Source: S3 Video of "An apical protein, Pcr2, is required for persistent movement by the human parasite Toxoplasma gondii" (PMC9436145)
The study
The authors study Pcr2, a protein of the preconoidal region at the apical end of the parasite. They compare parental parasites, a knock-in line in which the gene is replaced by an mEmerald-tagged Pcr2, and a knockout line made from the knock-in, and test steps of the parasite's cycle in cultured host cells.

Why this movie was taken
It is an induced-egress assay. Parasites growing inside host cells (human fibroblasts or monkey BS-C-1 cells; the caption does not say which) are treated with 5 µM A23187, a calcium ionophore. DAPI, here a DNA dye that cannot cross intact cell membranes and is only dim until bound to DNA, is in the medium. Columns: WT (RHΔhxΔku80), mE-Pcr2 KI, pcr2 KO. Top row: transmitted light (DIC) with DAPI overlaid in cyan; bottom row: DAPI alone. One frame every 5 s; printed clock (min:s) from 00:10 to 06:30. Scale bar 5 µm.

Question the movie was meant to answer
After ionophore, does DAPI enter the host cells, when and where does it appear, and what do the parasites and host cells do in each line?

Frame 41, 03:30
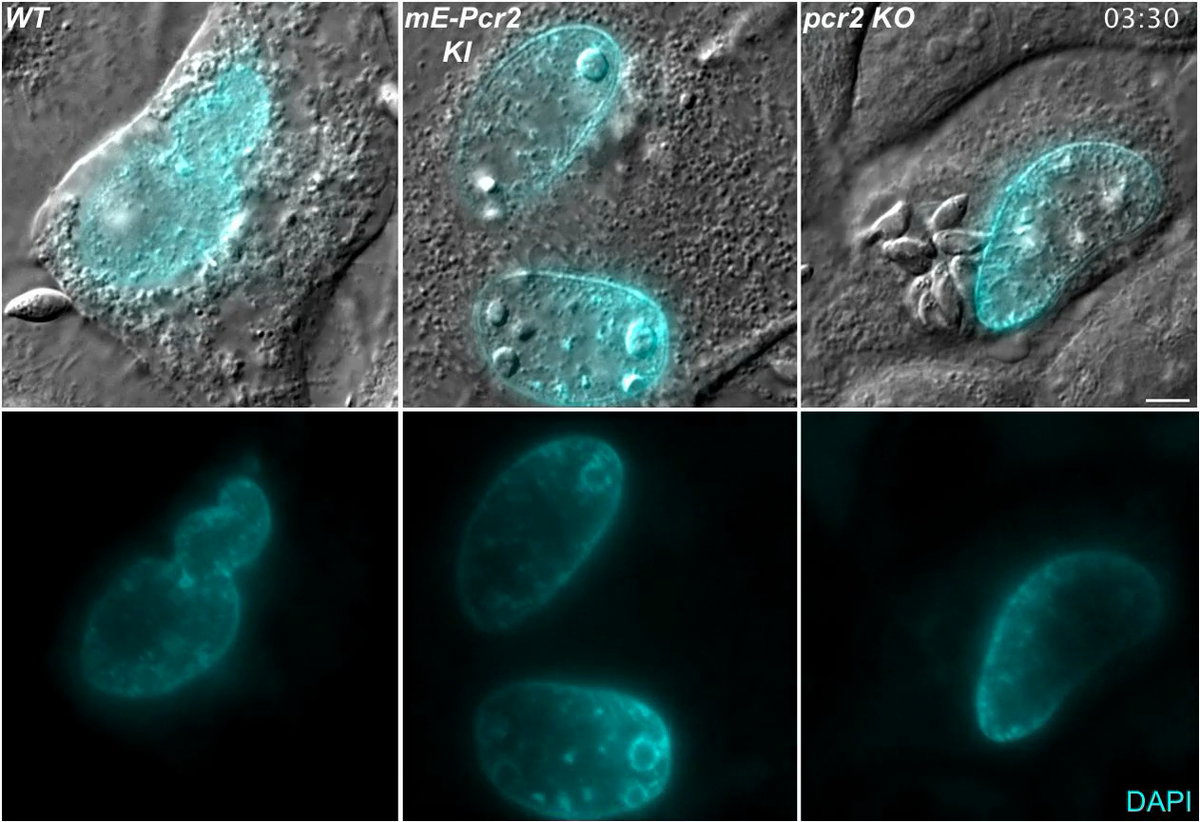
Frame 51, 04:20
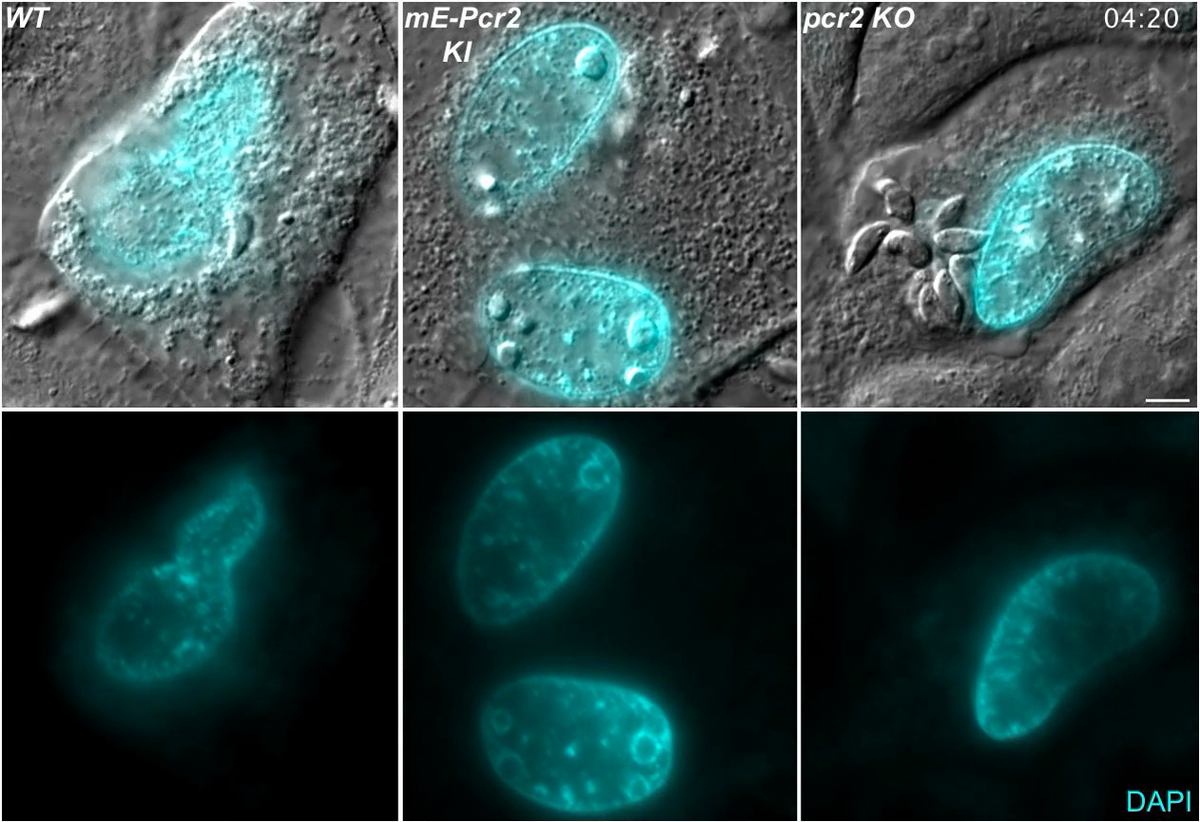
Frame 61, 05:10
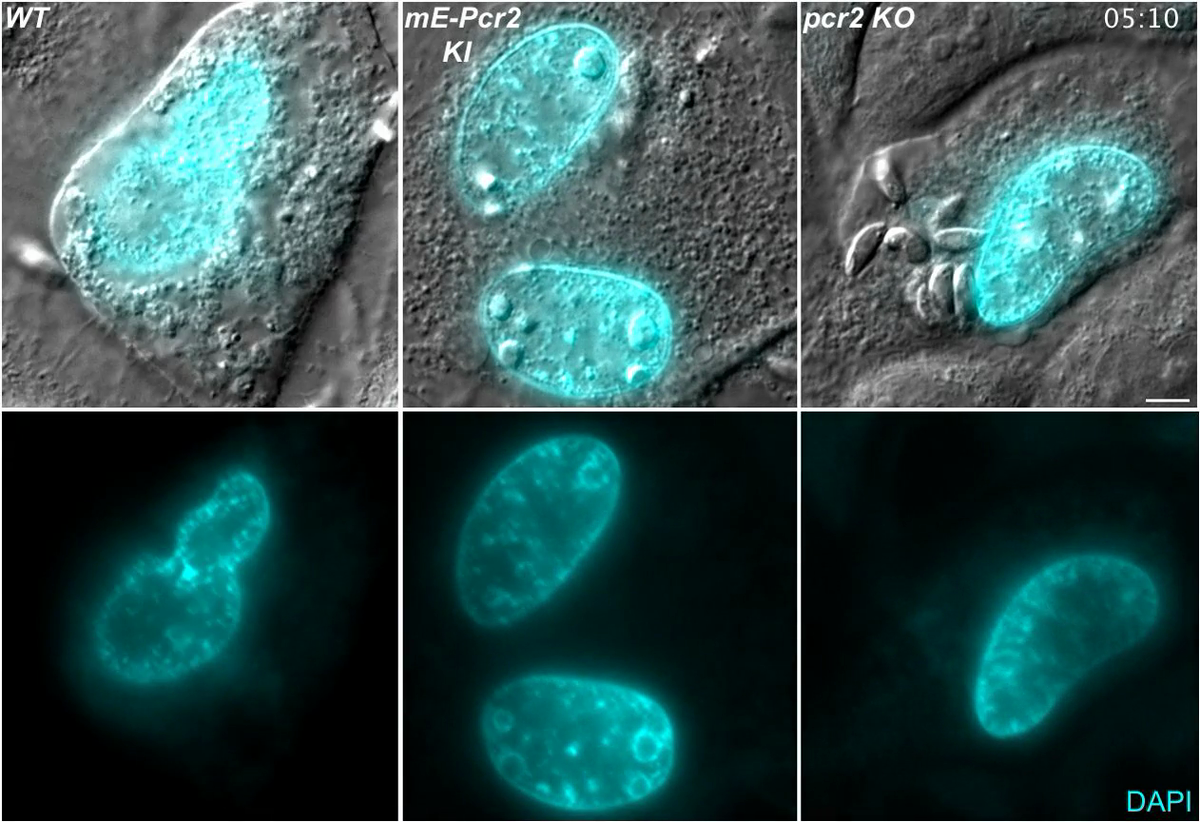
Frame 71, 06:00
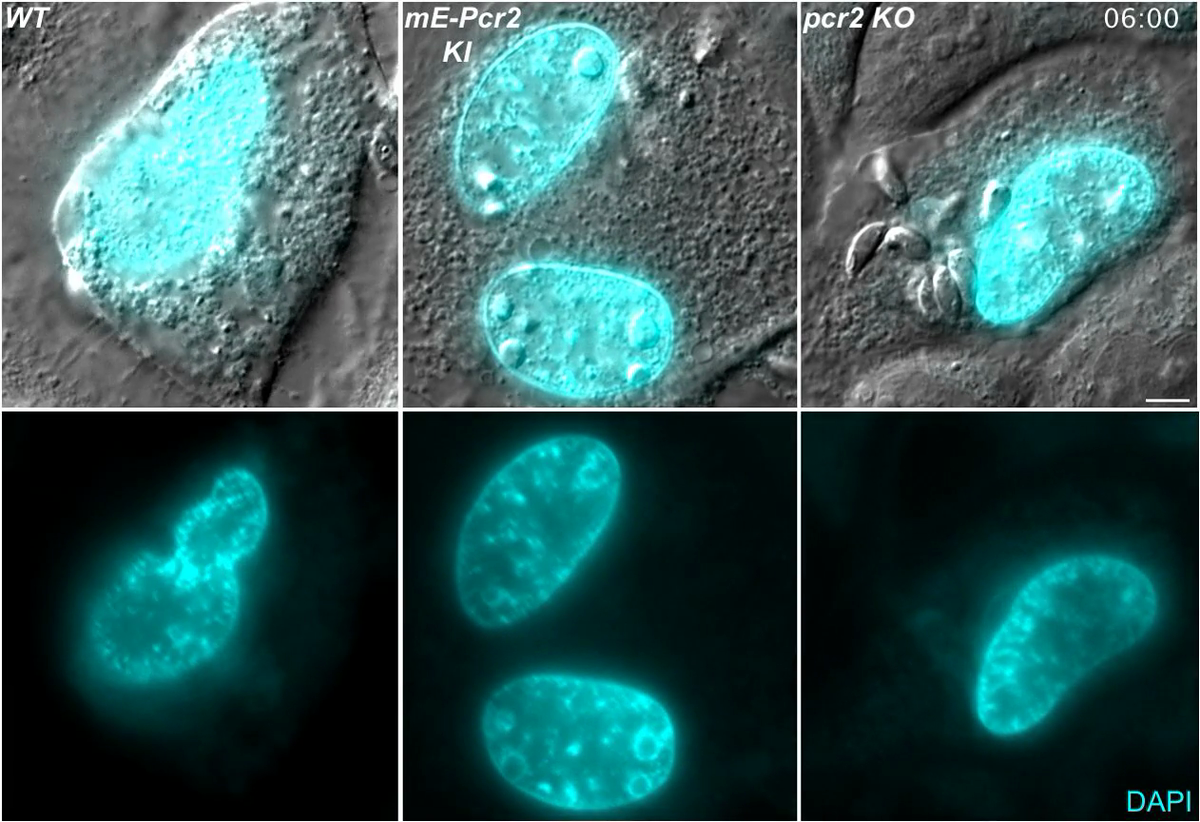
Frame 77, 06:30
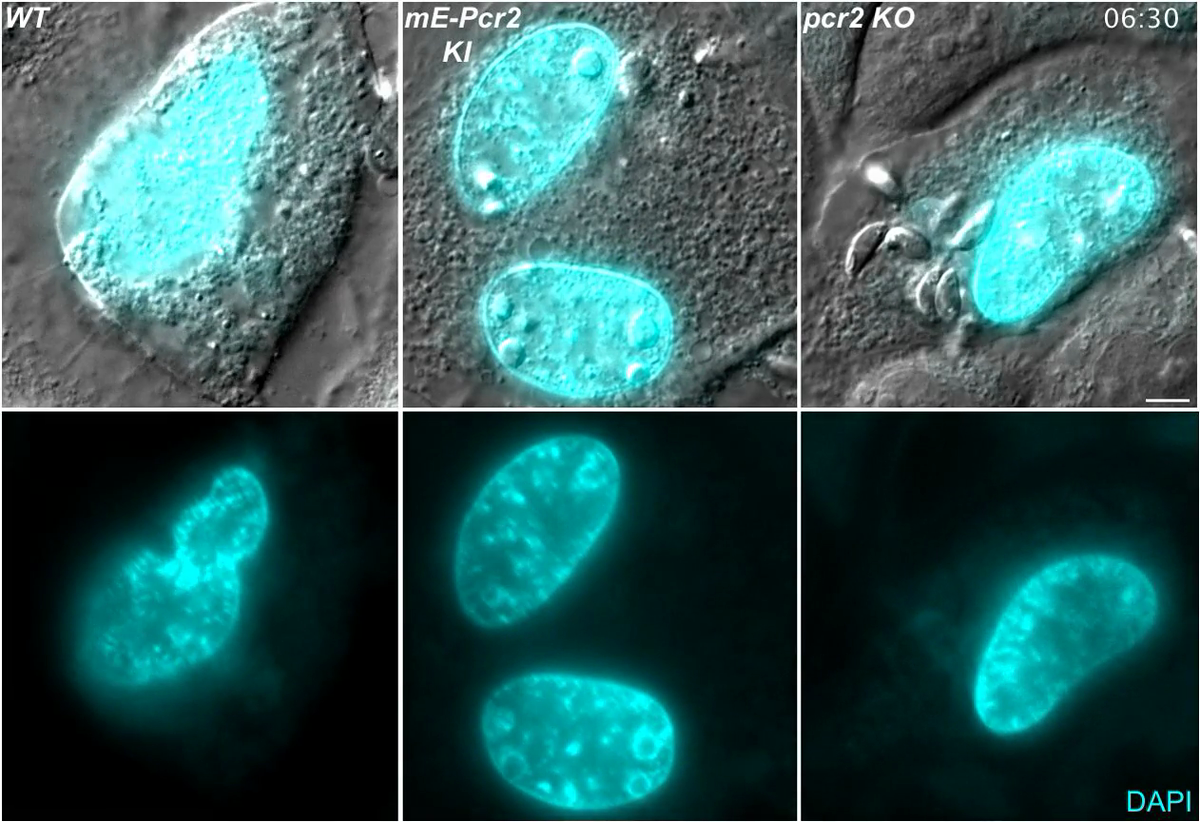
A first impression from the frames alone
Knockout parasites make isolated bursts of movement, from different members, long after the host is opened. The clusters mostly loosen and bend for about three minutes after DAPI reaches the host nucleus. Clear displacements then come one parasite at a time: a jump to the rounded border at 04:40-04:45, a slide along the nuclear edge from 05:25, and an emergence past the lower nuclear tip at 06:15-06:20. If ionophore only delivered one synchronous calcium signal, activity should be highest early and then fade. Scattered late bursts suggest each parasite crosses a threshold independently and repeatedly, for example through calcium or kinase oscillation or stochastic actin assembly. Gradual loss of a tether or of surrounding membrane could also free parasites one by one.

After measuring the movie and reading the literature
Mutant parasites move in isolated jerks
After a calcium drug opens the host cell, parasites lacking Pcr2 mostly stay in their cluster and move in short jerks with pauses and back-slides, which is the "spasmodic" movement that the source paper itself reports from this movie.

Two parts of the claim fail or stay unproved. The movements do not begin late: in six parasite windows there are 6 onsets in frames 18-34, 3 in 35-54 and 6 in 55-77 at the stricter threshold, although a passing extracellular parasite inflates the first count. And the parasites were not shown to act independently: neighbouring windows co-vary, and the test leans towards synchrony with all six windows (p=0.044) and is neutral when the most overlapping one is removed (p=0.21). Since fixed windows catch parts of neighbours, this does not prove coordination either. Whether calcium or kinase oscillation, actin assembly or a tether is the cause cannot be tested without reporters.

What is seen is real. All 3 events named by the reader are in the pixels: a jump to the rounded border at frames 55-57, a slide along the nucleus at 63-65 and a body emerging below the group at 75. The sliding parasite returns, advances and returns again by frame 77. Control windows are silent in that interval and drift is about 2 px or less, so host collapse and refocusing do not explain it. Other moves at frames 36-38 and 47-51 make the record stop-and-go throughout.

The behaviour repeats in 4 of 4 knockout vacuoles in three movies, but only 2 could be measured. In S4, one pcr2 knockout vacuole crosses threshold in 43 of 948 window-steps after two minutes, with 3 of 316 in controls, while the akmt knockout has 0 of 948. That vacuole becomes busier late (5, 1, 15, 22 per two minutes), unlike S3, so no common time course follows from two vacuoles. The other two agree by eye only, because host motion swamps the measurement. Lines with Pcr2 have already left by 02:00 in S2.

The source paper makes this its central result. It cites this movie for spasmodic movement, describes sudden forward movement, long pauses and backward sliding, and reports escape after vacillation. Fig 5B counts failed dispersal, Fig 7 pauses in gel, Fig 8A numbered parasites shifting sporadically and Fig 9 fitful invasion. Its Discussion weighs weak motor, failed transmission and intermittent signalling. My mild preference for mechanical stalling is inference.

The nearest known result is therefore the source paper. What is left as new is a timing count in one vacuole, and it did not support the reader's stronger reading.

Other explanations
1. Independent, repeated threshold crossing per parasite (calcium or kinase oscillation): repeated movement is seen, independence is not shown, signalling was not imaged. AKMT dispersal in KO after ionophore (Fig 8C) shows a calcium response at about 5 min, not its time course. About 20%; the authors' 'intermittent signalling' is close to it.
2. Gradual release of a tether or membrane as sole cause. For: bases stay near the cluster centre; late increase in S4 KO2. Against: the same parasite goes out and back; pauses persist in host-free gel. About 10%, contribution possible.
3. Mechanical coupling: one parasite's move pushes its neighbours. For: adjacent windows co-vary. It can explain shared steps but not what starts them.
4. Passive movement from collapse, drift or focus. Against: controls silent in frames 55-77; akmt KO still after lysis. About 3%.
5. Late clustering by chance or by choice of window: supported for S3, where 6 onsets precede frame 35 and 6 follow frame 54.
Remaining probability: causes not listed.

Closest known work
Nearest: PMC9436145, the source (opened): same movie, same stop-and-go egress, same candidate causes. Left as new: only a per-parasite timing count in one S3 vacuole, which did not show late onset or independence.
PMC3164638 (AKMT, opened): lysis without egress, knockouts largely immotile, 'sporadic' engagement proposed; differs by near paralysis.
PMC13387612 (APR9/KinesinA, opened): only sporadic movement in a small minority after A23187.
PMC4850295 (GCaMP, opened): asynchronous calcium fluxes between parasites after Enh1 then zaprinast; other drugs, no Pcr2 mutant.
PMC12663574 (opened): only a citation of Pcr2 returned. PMC13518913 (opened): no Pcr2 match. PMC4636360, PMC6372287: search results only.

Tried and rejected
Whole-panel differences were dominated by host and focus changes. A tile analysis gave no output and was replaced; there S4 KO1 and S2 KO were unusable, and the S4 akmt panel had a vacuole peak near 500 s matched by its control. Kymographs showed abrupt steps but no independent timing. Rejected: large moves starting only near 04:40. Not shown: independence. Cannot be run here: calcium, actin or tether tests, immobilised parasites, and a late comparison with WT, KI or complemented lines, which have left. Individual parasites were not tracked.

